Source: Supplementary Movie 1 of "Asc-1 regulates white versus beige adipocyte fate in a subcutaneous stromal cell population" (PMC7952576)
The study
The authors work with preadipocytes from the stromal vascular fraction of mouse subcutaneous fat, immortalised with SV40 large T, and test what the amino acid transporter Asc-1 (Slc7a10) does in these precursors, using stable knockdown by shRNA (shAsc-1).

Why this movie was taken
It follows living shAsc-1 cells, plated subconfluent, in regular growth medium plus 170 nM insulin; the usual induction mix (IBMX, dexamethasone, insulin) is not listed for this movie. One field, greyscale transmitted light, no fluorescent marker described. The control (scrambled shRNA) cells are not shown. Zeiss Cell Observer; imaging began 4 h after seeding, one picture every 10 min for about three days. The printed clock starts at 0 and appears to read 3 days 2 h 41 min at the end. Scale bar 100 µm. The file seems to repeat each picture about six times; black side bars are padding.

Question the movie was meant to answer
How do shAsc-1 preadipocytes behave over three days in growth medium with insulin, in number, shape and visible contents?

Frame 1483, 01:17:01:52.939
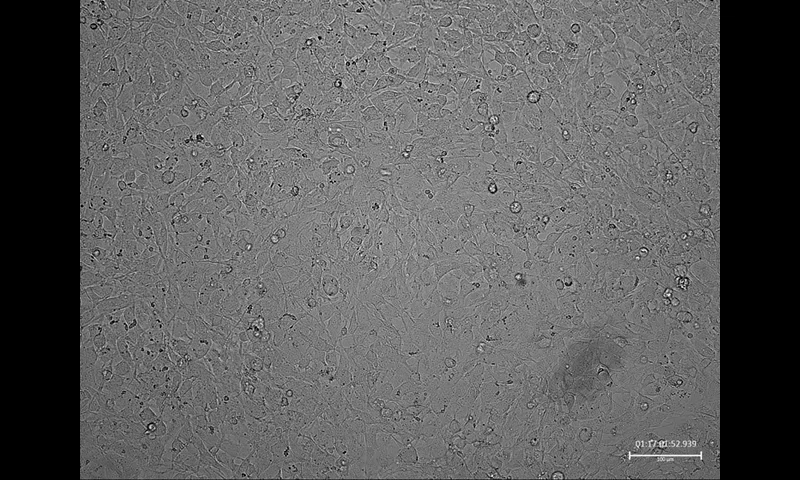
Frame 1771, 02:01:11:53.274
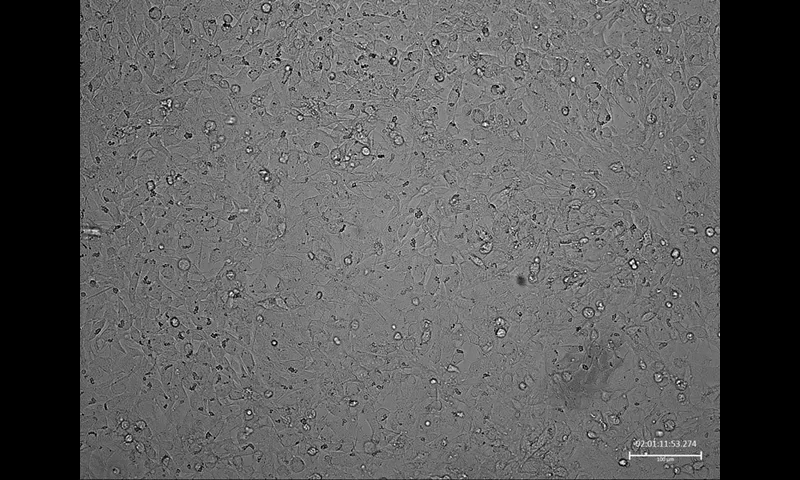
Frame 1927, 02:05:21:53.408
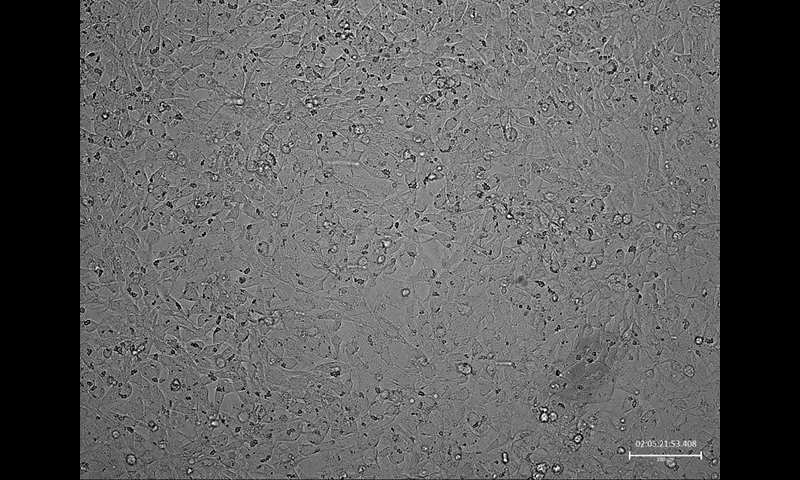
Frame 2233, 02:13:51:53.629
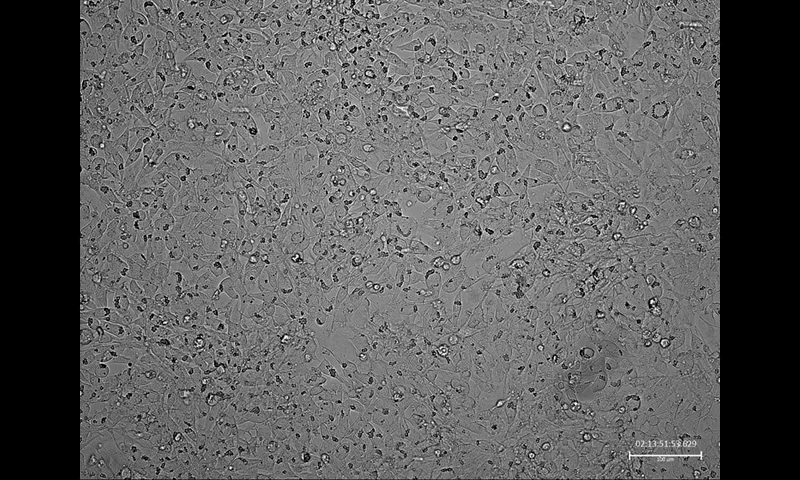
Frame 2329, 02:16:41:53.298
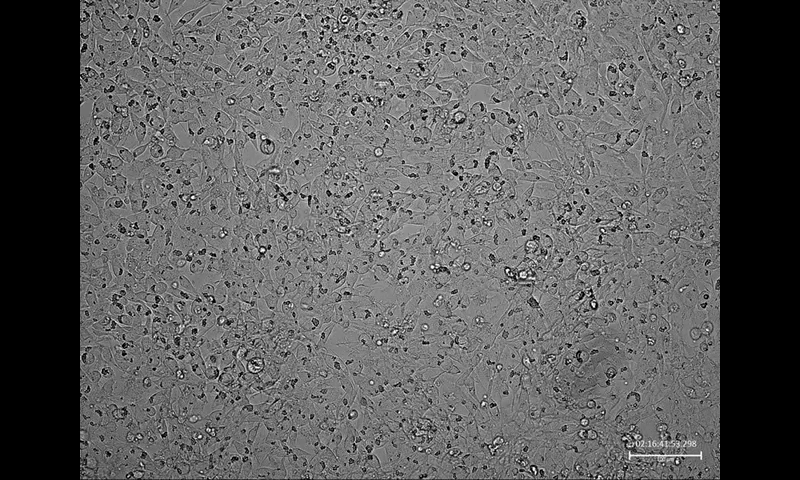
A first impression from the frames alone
ShAsc-1 precursors fill with dark juxtanuclear granules without IBMX or dexamethasone. Seen: specks are sparse at about 1 d 10:30, thicken from about 1 d 12:30, and end as dark rosettes or crescents in most attached cells. Known: preadipocytes usually need cAMP and glucocorticoid signals before they store lipid. Inference: either the differentiation barrier is low in these cells, so that insulin and crowding are enough, or a lysosomal or autophagic compartment is expanding, perhaps through altered handling of small neutral amino acids. The near-universal response looks less like rare commitment than a change in the state of the whole population. No control is shown, so Asc-1 cannot be credited.

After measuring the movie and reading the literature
Fat droplets fill Asc-1-depleted precursors in insulin alone
In one filmed field of fat-cell precursors depleted of the transporter Asc-1, most cells that could be outlined ended three days in insulin with dark clusters beside the nucleus; these are very probably fat droplets, and the source paper already uses this movie to show spontaneous fat-cell formation.

Untested first: this movie has no lipid dye, no scrambled or insulin-free companion and no rescue. What the granules are, and why they appear, is therefore inferred.

What is seen holds up. In one field of shAsc-1 cells, dark area grows about fifty-fold, from 0.19 to 9.6 %. The rise starts at about 29.6 h, some five hours before the first frame given, and all 16 of 16 tiles reach half their final level at 55-64 h. At frame 2656, about 26 of 31 clearly outlined attached cells carry a dark cap or rosette beside the area taken to be the nucleus. That is an unblinded count that favours clear cells, so 'most', not 'near-universal'. Refocusing steps exist, but the early rise runs through a stretch of steady contrast.

Lipid droplets are the best reading. Confluent shAsc-1 preadipocytes hold about four times the NMR lipid of scrambled cells. Insulin alone gives PPARγ and UCP1 protein in shAsc-1 and not visibly in scrambled cells, and leaves Pparγ at baseline in unmodified sorted cells. Lysosomal swelling is not formally excluded.

A low barrier to differentiation, the reader's first alternative, is the authors' own conclusion: they cite this movie as confirming spontaneous differentiation. The cause is less secure than the phenomenon. One shRNA is listed, the insulin blot is n = 1, one supporting blot is unevenly loaded and the preadipocyte Pparγ difference carries no significance bracket there, and the inhibitor did not alter differentiation as such. Insulin strengthens a state already primed without it. Crowding comes before the rise, which is order, not cause.

Does a dividing subset take over, as the authors say, or are cells recruited across the sheet? The movie does not settle it. Dark objects double in 5.4-7.5 h at 27-36 h in 9 of 9 settings, too fast for division alone if objects stood for cells, but from 45 h the estimates run from 7.5 to 157 h. No patches were found, yet a synthetic control shows the test misses small or dispersed families. I could not follow a laden cell through division.

Among papers opened, E6AP knockdown in 3T3-L1 also bypasses the cocktail, and unstained filming of droplets in dividing fat cells is published. The finding is real, ordinary in kind and in the source paper. Only timing in one field is left as new.

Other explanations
1. Lysosomal or autophagic expansion (about 0.06). For: juxtanuclear site; altered amino acids in this line. Against: NMR lipid and adipogenic markers. Untested: no lysosome or lipid dye; a mixture is possible.
2. Lipid loading in stressed cells without adipogenesis (about 0.04 as main process). For: many rounded or refractile cells. Against: Pparγ, Prdm16 and Ucp1 higher with insulin in this line.
3. Focus or display artefact (under 0.02). Focus-like steps exist but the rise runs through a steady stretch.
4. Floating debris (under 0.02 as the main signal). Removing objects at bright floating cells still leaves 595 of 765.
5. For the cause: line drift or selection rather than Asc-1 loss (about 0.3). No rescue of this phenotype found.
6. For how laden cells multiply: the authors' differentiated subset that divides and takes over, against recruitment of new cells. NOT decided by the movie. In favour of recruitment: object number doubles in 5.4-7.5 h at 27-36 h in all 9 of 9 settings. Against: at 36-45 h the range widens to 4.6-14.8 h, and at 45-54 h to 7.5-157 h, which division could supply; objects are droplets or groups, not cells. The lack of patches is weak evidence: on synthetic families the test found spread of 30 px in 0.91-1.00 of runs for 4-8 members, but only 0.30-0.54 for pairs, and only 0.06-0.15 when members spread 120 px.

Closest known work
Nearest: PMC7952576 (source; opened): same movie, same conclusion. Left over: only the measured timing in one field (rise from about 29.6 h, half-level 55-64 h) and a rough laden count.
PMC3676453 (opened): E6AP knockdown in 3T3-L1 gives lipid droplets without the MDI cocktail, by Oil Red O at 10 days. Same kind of result; different gene, end-point only.
PMC9512047 (review, opened): SLC7A10 inhibition increases lipid in mouse and human adipocyte cultures; not spontaneous differentiation. It also reports conflicting effects on thermogenic genes.
PMC5407891 (opened): unstained phase-contrast time-lapse of droplets and laden dividing cells in 3T3-L1; differentiated by induction.
PMC8107076 (not opened; abstract opening): poly-lysine induces 3T3-L1 adipogenesis in insulin-free medium.

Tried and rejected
Focus or contrast as cause: steps found, but the early rise occurs between them. Shift or scene change at the 22.2 h gap: same cells, no shift over 1 px. Broad claim of recruitment from 27 to 50 h: withdrawn, because doubling times after 36-45 h depend strongly on merging settings. Absence of patches as evidence against outgrowth: downgraded after the synthetic positive control. Following a laden cell through mitosis: inconclusive at this resolution, so the authors' claim of dividing laden cells is neither confirmed nor refuted. Laden fraction at early times: not countable, outlines too faint. Texture as cell-free area: rough proxy, only 7-8 % at frame 1. Bright-object area as a contrast control: not clean, since it rises too through halos and floating cells.

